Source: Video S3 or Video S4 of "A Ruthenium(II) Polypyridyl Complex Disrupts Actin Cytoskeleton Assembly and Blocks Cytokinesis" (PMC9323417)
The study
The authors test what a dinuclear ruthenium complex, RuRuPhen, does to the protein actin in cell-free assays and to the cytoskeleton and behaviour of cultured human cancer cells.

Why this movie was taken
It is part of a set of time-lapse movies, two of untreated and two of treated cells. Here A2780-CP70 (CP70) ovarian cancer cells are most likely those treated with 100 µM RuRuPhen, followed from 0 to 20 h. Single panel: a greyscale transmitted-light image with a red overlay. The paper does not say what the red reports; it may be light emitted by the complex itself, but this is unsure. There are 121 frames, which would be about 10 min apart if they evenly cover the 20 h. No clock or scale bar is visible in the first and last frames.

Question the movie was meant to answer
How do CP70 cells behave and divide over 20 h with the complex, compared with untreated cells?

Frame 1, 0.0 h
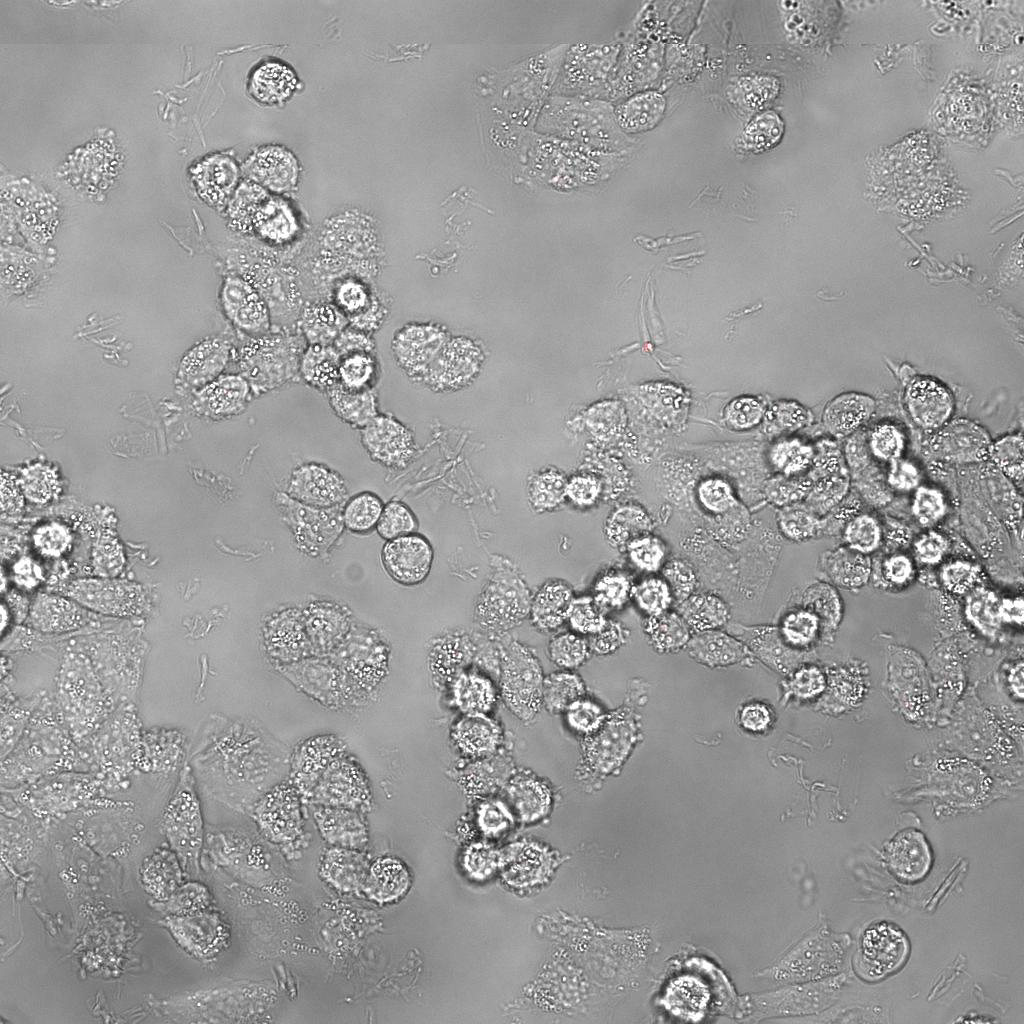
CP70 cells are adherent ovarian cancer cells, derived in other work as a cisplatin-resistant line, and their shape depends on actin. Actin polymerisation pushes out the flat cell edge, actomyosin bundles pull against adhesions, and the contractile cortex rounds a cell up for mitosis before an actomyosin ring cleaves it in two. A closely related report says the phenanthroline dinuclear complex binds G-actin in live CP70 cells, hinders filament assembly, blocks late cytokinesis and slows movement [PMC9890726]. Spreading, migration and the final separation of daughters are therefore the steps to watch, and 20 h is long enough for many cells to attempt a division.

The starting state of the population cannot be read here. Except for a narrow strip along the upper edge, this frame repeats the scene recorded at 7.7 h, so its rounded cells, its touching smooth trio and its specks of overlay signal say nothing about the first minutes of treatment. Within the true strip only the upper parts of a few attached cells show, with thin edges and granules or vesicles in their cytoplasm. They are spread at this point; whether the rest are attached, mitotic or dying is unknown.

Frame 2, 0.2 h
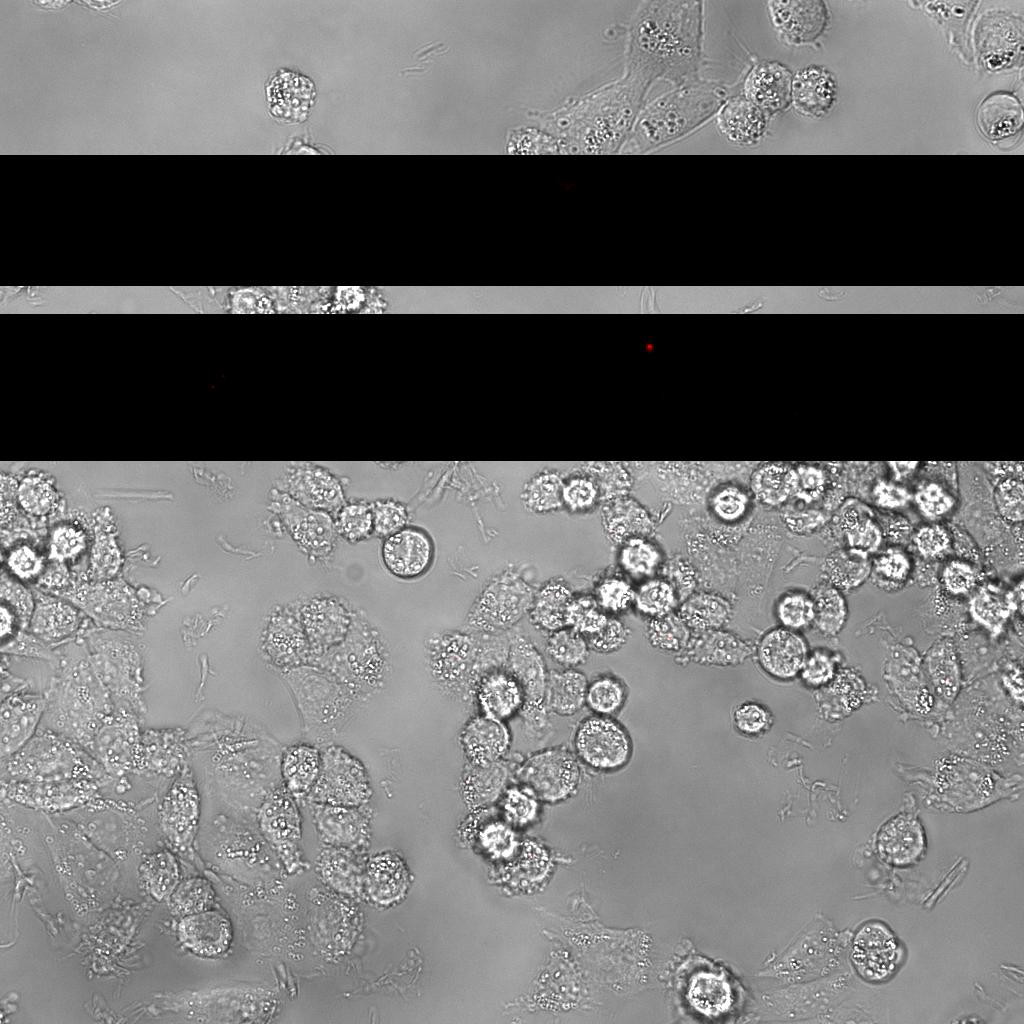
Only the cells along the upper edge can be read at this time. The lower half of the frame repeats the scene recorded at 8.2 h, and two bands carry no transmitted light, so the cell with a metaphase-like band, the knobbly pair and the spheres around the central cluster belong to that later time and are not early mitoses.

In the true strip, the upper island is made of thin, well-spread CP70 cells whose granules or vesicles gather around the cell centre, as expected when actin-driven spreading keeps the margin flat. Beside it three rounded, granular, knobbly cells touch one another, with fine fibres running from them to the substrate; these are probably retraction fibres left where adhesions held. Near the far edge a smooth sphere with its granules pushed to one side could be mitotic or loosely attached. One view cannot separate these.

The overlay signal on the substrate strand lies in a band without transmitted light, probably from the later time as well, so it is no evidence about uptake at the start.

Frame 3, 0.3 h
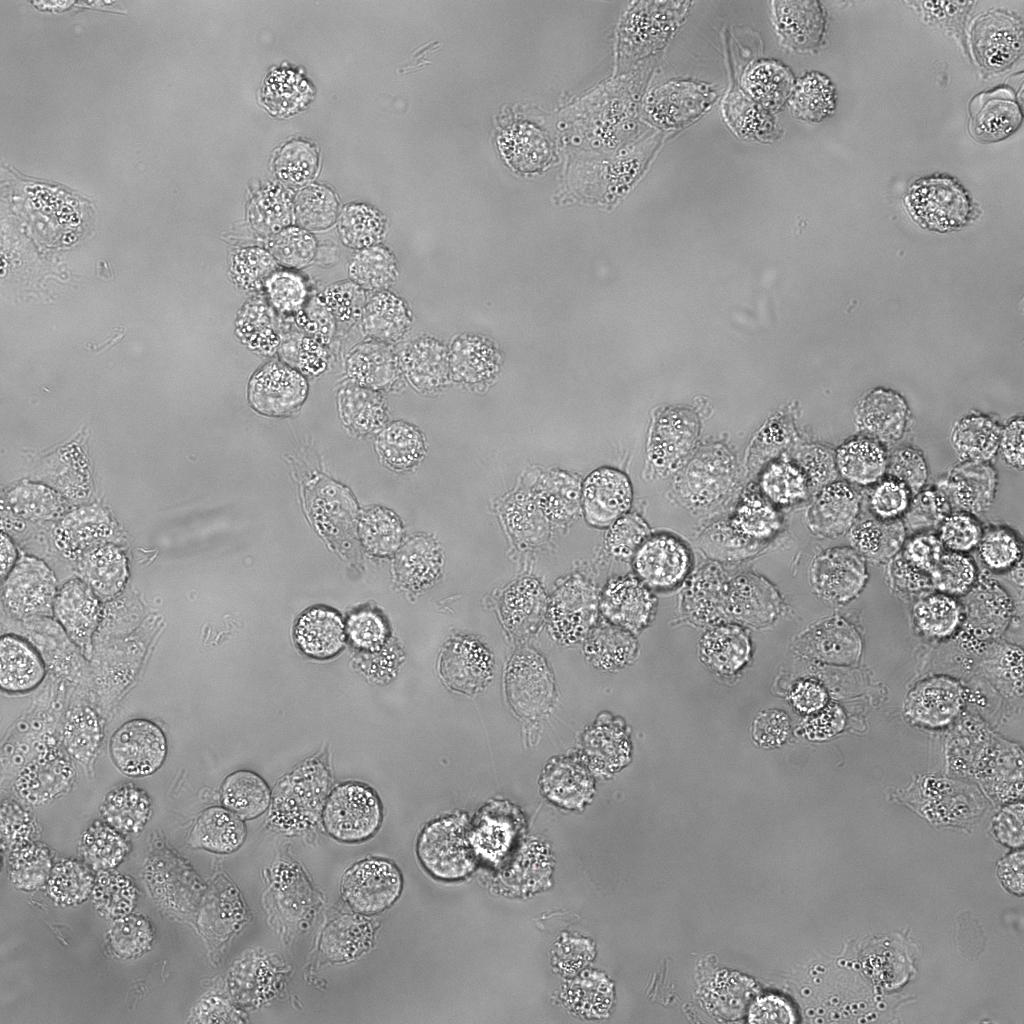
This is the first complete early view, and it shows a CP70 population that is partly spread and largely rounded. Many cells are round, granular and knobbly and touch in chains, beside a few large smooth spheres that may be mitotic, while the upper island is flat and cohesive. The field is the same one followed afterwards.

The upper strip allows comparison with 10 min earlier. One flat island cell has pulled in its margins to a compact oval, while a round neighbour has extended a long, thin process. A smooth sphere near the edge has gained clear bulges, probably blebs where the cortex weakened or came off the membrane; a cell in anaphase can also vent pressure this way. So contraction, protrusion and cortical remodelling all operate, though retraction and blebbing could also be early stress.

Two smaller smooth cells in contact, lower left, are probably recent daughters, though they may have divided before treatment. No overlay signal is evident here, so uptake is unsupported.

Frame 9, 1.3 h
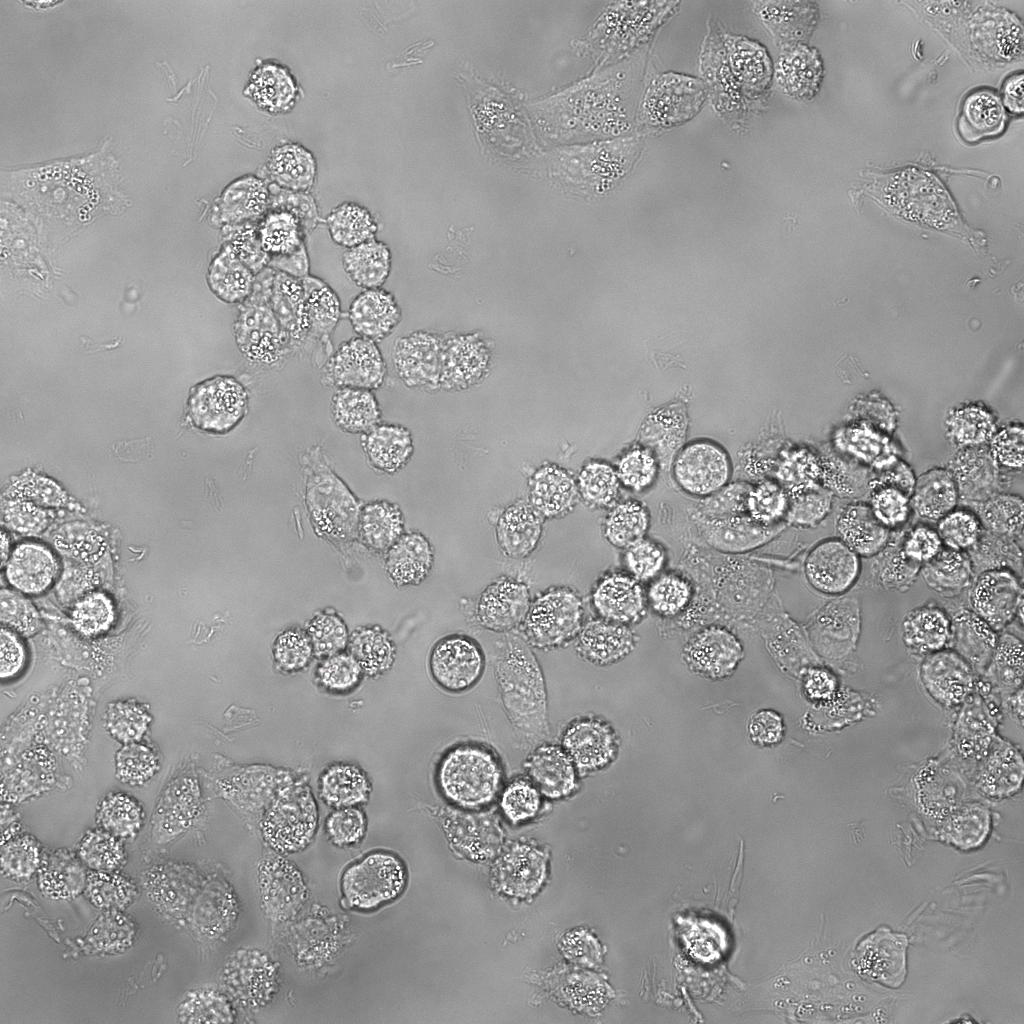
CP70 cells are now completing visible divisions in the presumed complex, so actomyosin can round them up and cleave them. Near the central cluster, one large sphere became two smaller touching cells by 0.5 h, and its neighbour by 0.8 h. The smooth sphere in the small group to their left, and another in the lower left, also split by about 0.8 h. New cells keep entering: a granular cell beside the cluster drew into a smooth sphere by 0.8 h. In the lower left, an elongated sphere with bulging ends is probably in anaphase, its polar blebs venting cortical pressure.

The daughters turn knobbly within tens of minutes, so blebbing follows cleavage here, but the 0.5 h pair are still rounded 50 min later. Slow respreading could be a drug effect or normal for this line; only controls can tell. At the margin of the upper island a rounded cell flattens and sends out processes by 1.3 h, whereas the oval cell inside the island, which had drawn in its edges, stays compact. Spreading therefore works in some cells, but that retraction has not reversed. There is still no evident overlay signal.

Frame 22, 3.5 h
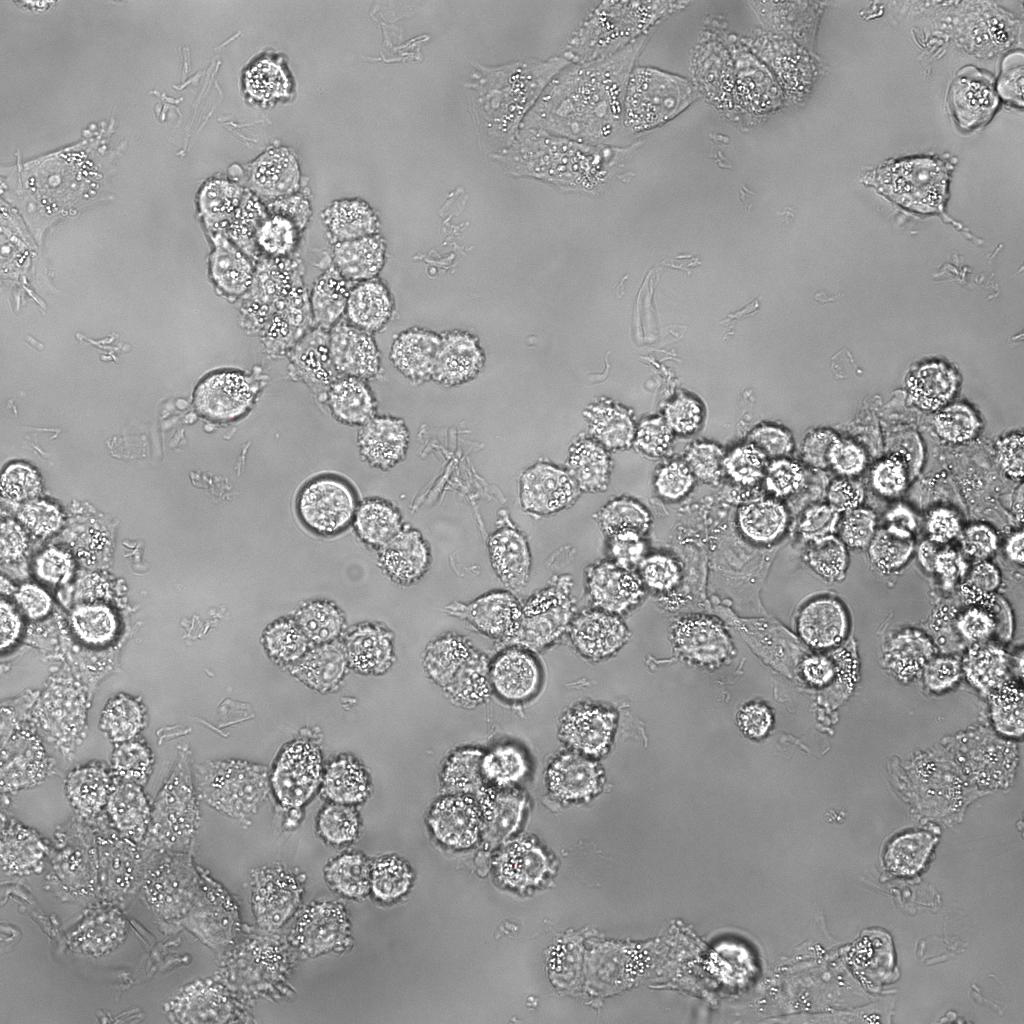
CP70 cells keep dividing in the presumed complex, and new cells keep replacing those that finish, so this looks like ongoing cycling rather than mitotic arrest. The elongated lower-left cell had become two by 1.7 h, confirming the anaphase reading. The two large spheres of the central cluster also split by 2.0 h, and near them another sphere pinched into a dumbbell at 2.3 h and separated by 2.8 h, so the contractile ring is still working. Meanwhile three well-spread cells drew in their edges and became smooth spheres by 3.2–3.5 h, probably entering mitosis.

The slower step is return to the substrate. The lower-left daughters are still round and knobbly almost 2 h after cleavage, so rounded cells accumulate in chains and clumps. Yet cells in the upper island and at the bottom have flattened, so spreading is not blocked. Weak adhesion, altered actin or this line's normal habit could explain the lag. The overlay signal remains virtually absent.

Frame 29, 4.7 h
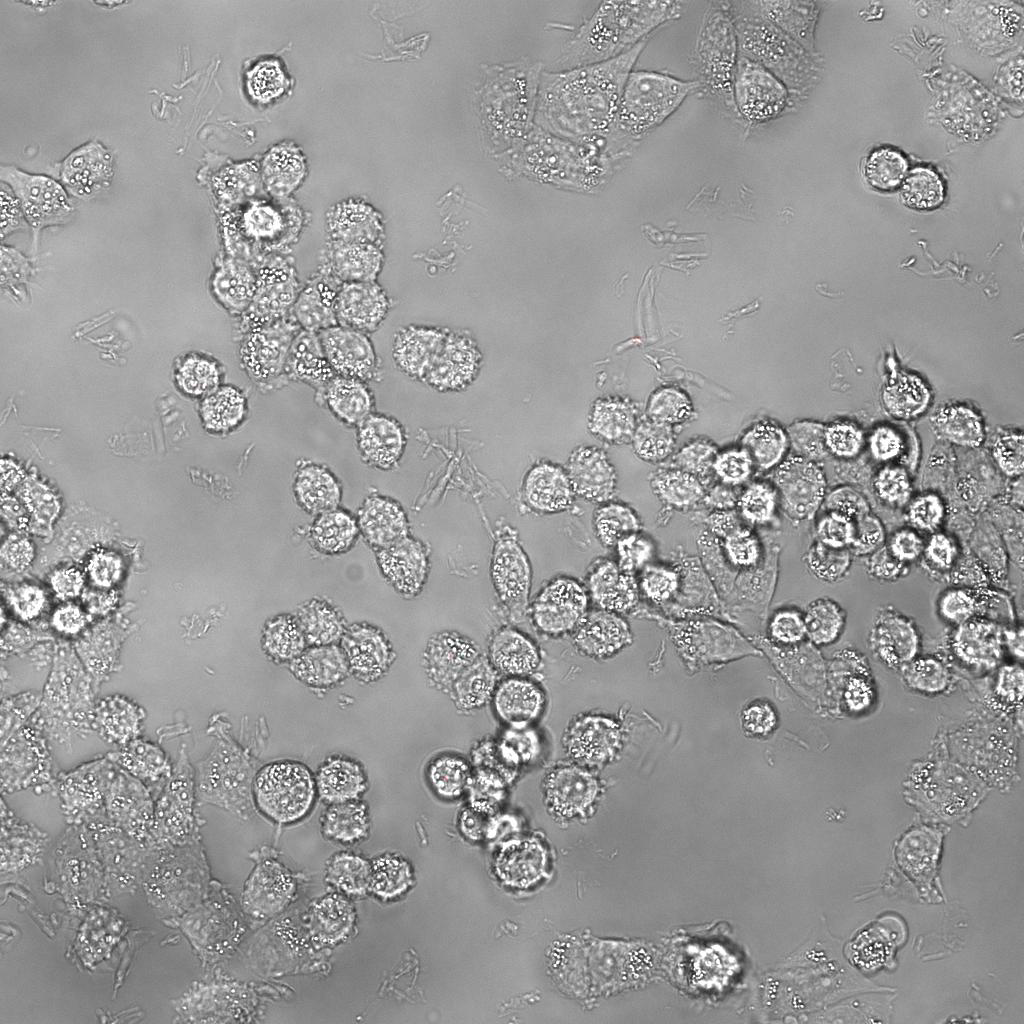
CP70 cells are now running through mitosis at what looks like a brisk pace in the presumed complex, so neither spindle-checkpoint exit nor actomyosin cleavage appears blocked. Some can be followed from spread to divided: the triangular cell, upper right, gives up its adhesions, is a sphere by 4.0 h and two daughters by 4.5 h. The oval cell below the upper-left island rounds by about 3.8 h and has cleaved by 4.3 h. Two spheres in the lower central clump also divide by 4.7 h. Beside the lower-left pair, another cell has become a large smooth sphere, still tethered by a retraction fibre. One central sphere has stayed round for over an hour, so timing varies.

At the upper left edge, a spread cell rounds by 4.3 h, elongates at 4.5 h, and its probable daughters are already flattening at 4.7 h. My earlier emphasis on slow respreading therefore does not fit every cell; prior adhesion may matter. The overlay signal marks a substrate strand, with only isolated specks on cells.

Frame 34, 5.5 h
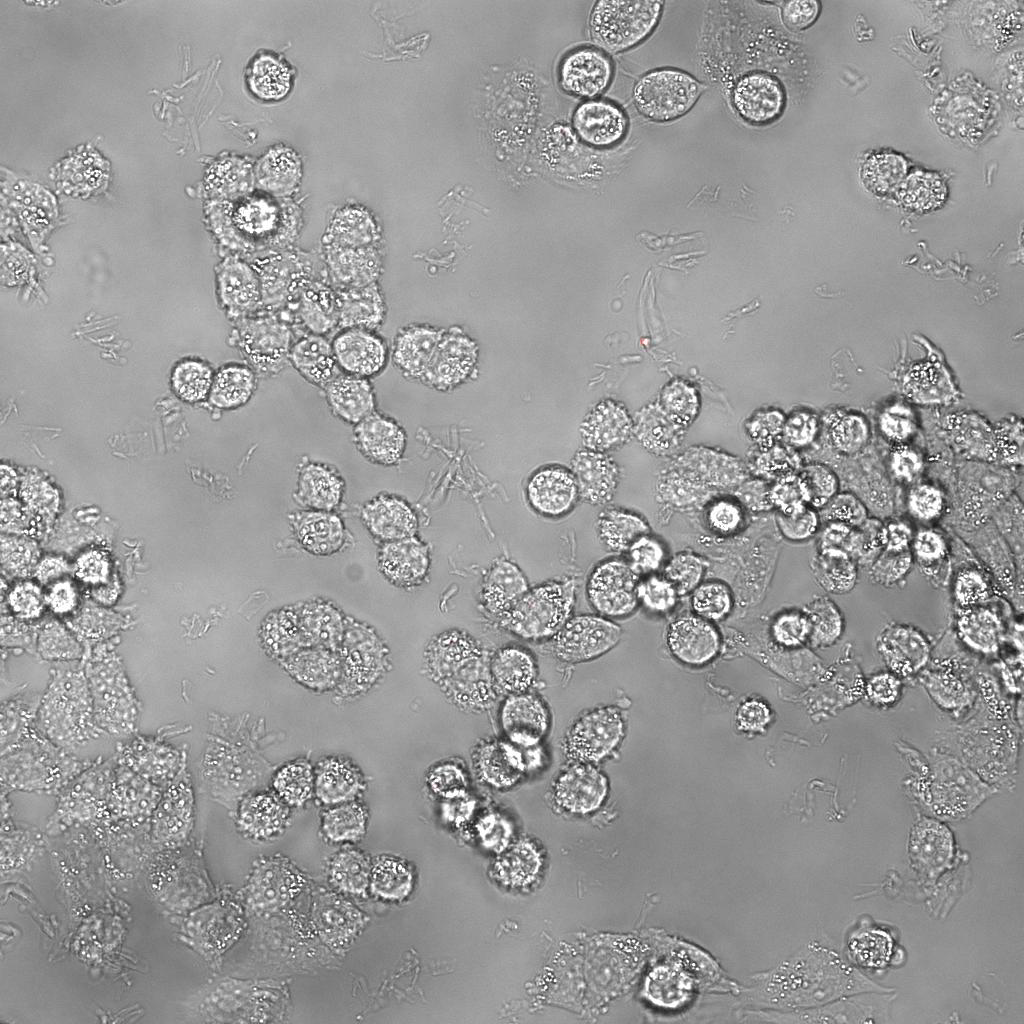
CP70 cells in the same island are now entering mitosis close together, so even well-attached cells can dismantle their adhesions and round up on cue. In the upper island, one cell still flat at 5.0 h is a tense sphere by 5.2 h and two daughters by 5.5 h; its neighbours round up or become smooth ovals, some still tethered. Shared lineage or plating history could explain this loose synchrony. Rounding and cleavage within about half an hour argue against prolonged spindle-checkpoint arrest in that cell.

Elsewhere, the tethered lower-left sphere has divided by 5.2 h, and its daughters are knobbly by 5.5 h. In the right-hand cluster, a spread cell rounds by 5.2 h and has split by 5.5 h, as has the large sphere at the cluster's top.

Reattachment also continues: the upper-right daughters flatten, and the lower-centre quartet broadens into a cohesive patch. This further weakens my idea of a general spreading defect, though only controls can exclude a delay. The overlay signal is still essentially a speck on the strand.

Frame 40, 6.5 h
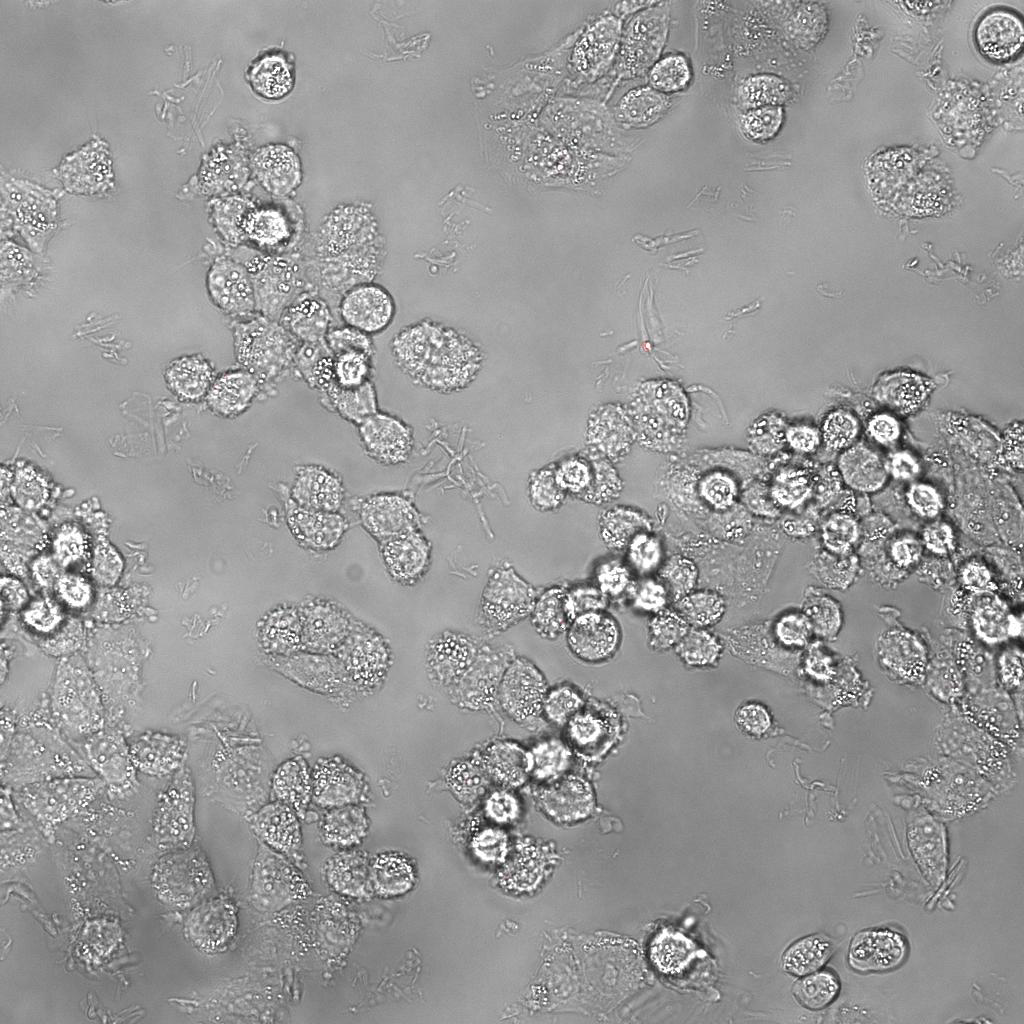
CP70 cells of the upper island finish a burst of divisions, so several well-attached neighbours round up and cleave almost together. After the first pair at 5.5 h, the round cell on the island's right has pinched by 5.7 h, and another cell at the upper edge and the smooth oval neighbour have each become two by 6.0 h. Left of the central cluster, a cell still irregular and attached at 5.5 h is a sphere by 5.7 h, elongated at 6.2 h and two daughters at 6.3 h.

The timing is not uniform. A smooth sphere below the central cluster appears to have stayed round from about 3.2 h until it gives way to two smaller cells near 6.3 h. About 3 h in the round state suggests a slow spindle checkpoint in that cell, yet it is probably not a permanent arrest, although crowded neighbours make its identity less certain.

Respreading differs even within one island. The first daughters flatten against neighbours within about 40 min, so actin-driven spreading works; the later pair stay compact ovals and the right-hand pair stay round and knobbly. Crowding may hold daughters up in clumps, but cannot explain all of this. Sisters that remain in contact may still be joined, since cleavage seen here does not report abscission. The overlay signal marks mainly the strand and one clump on the island.

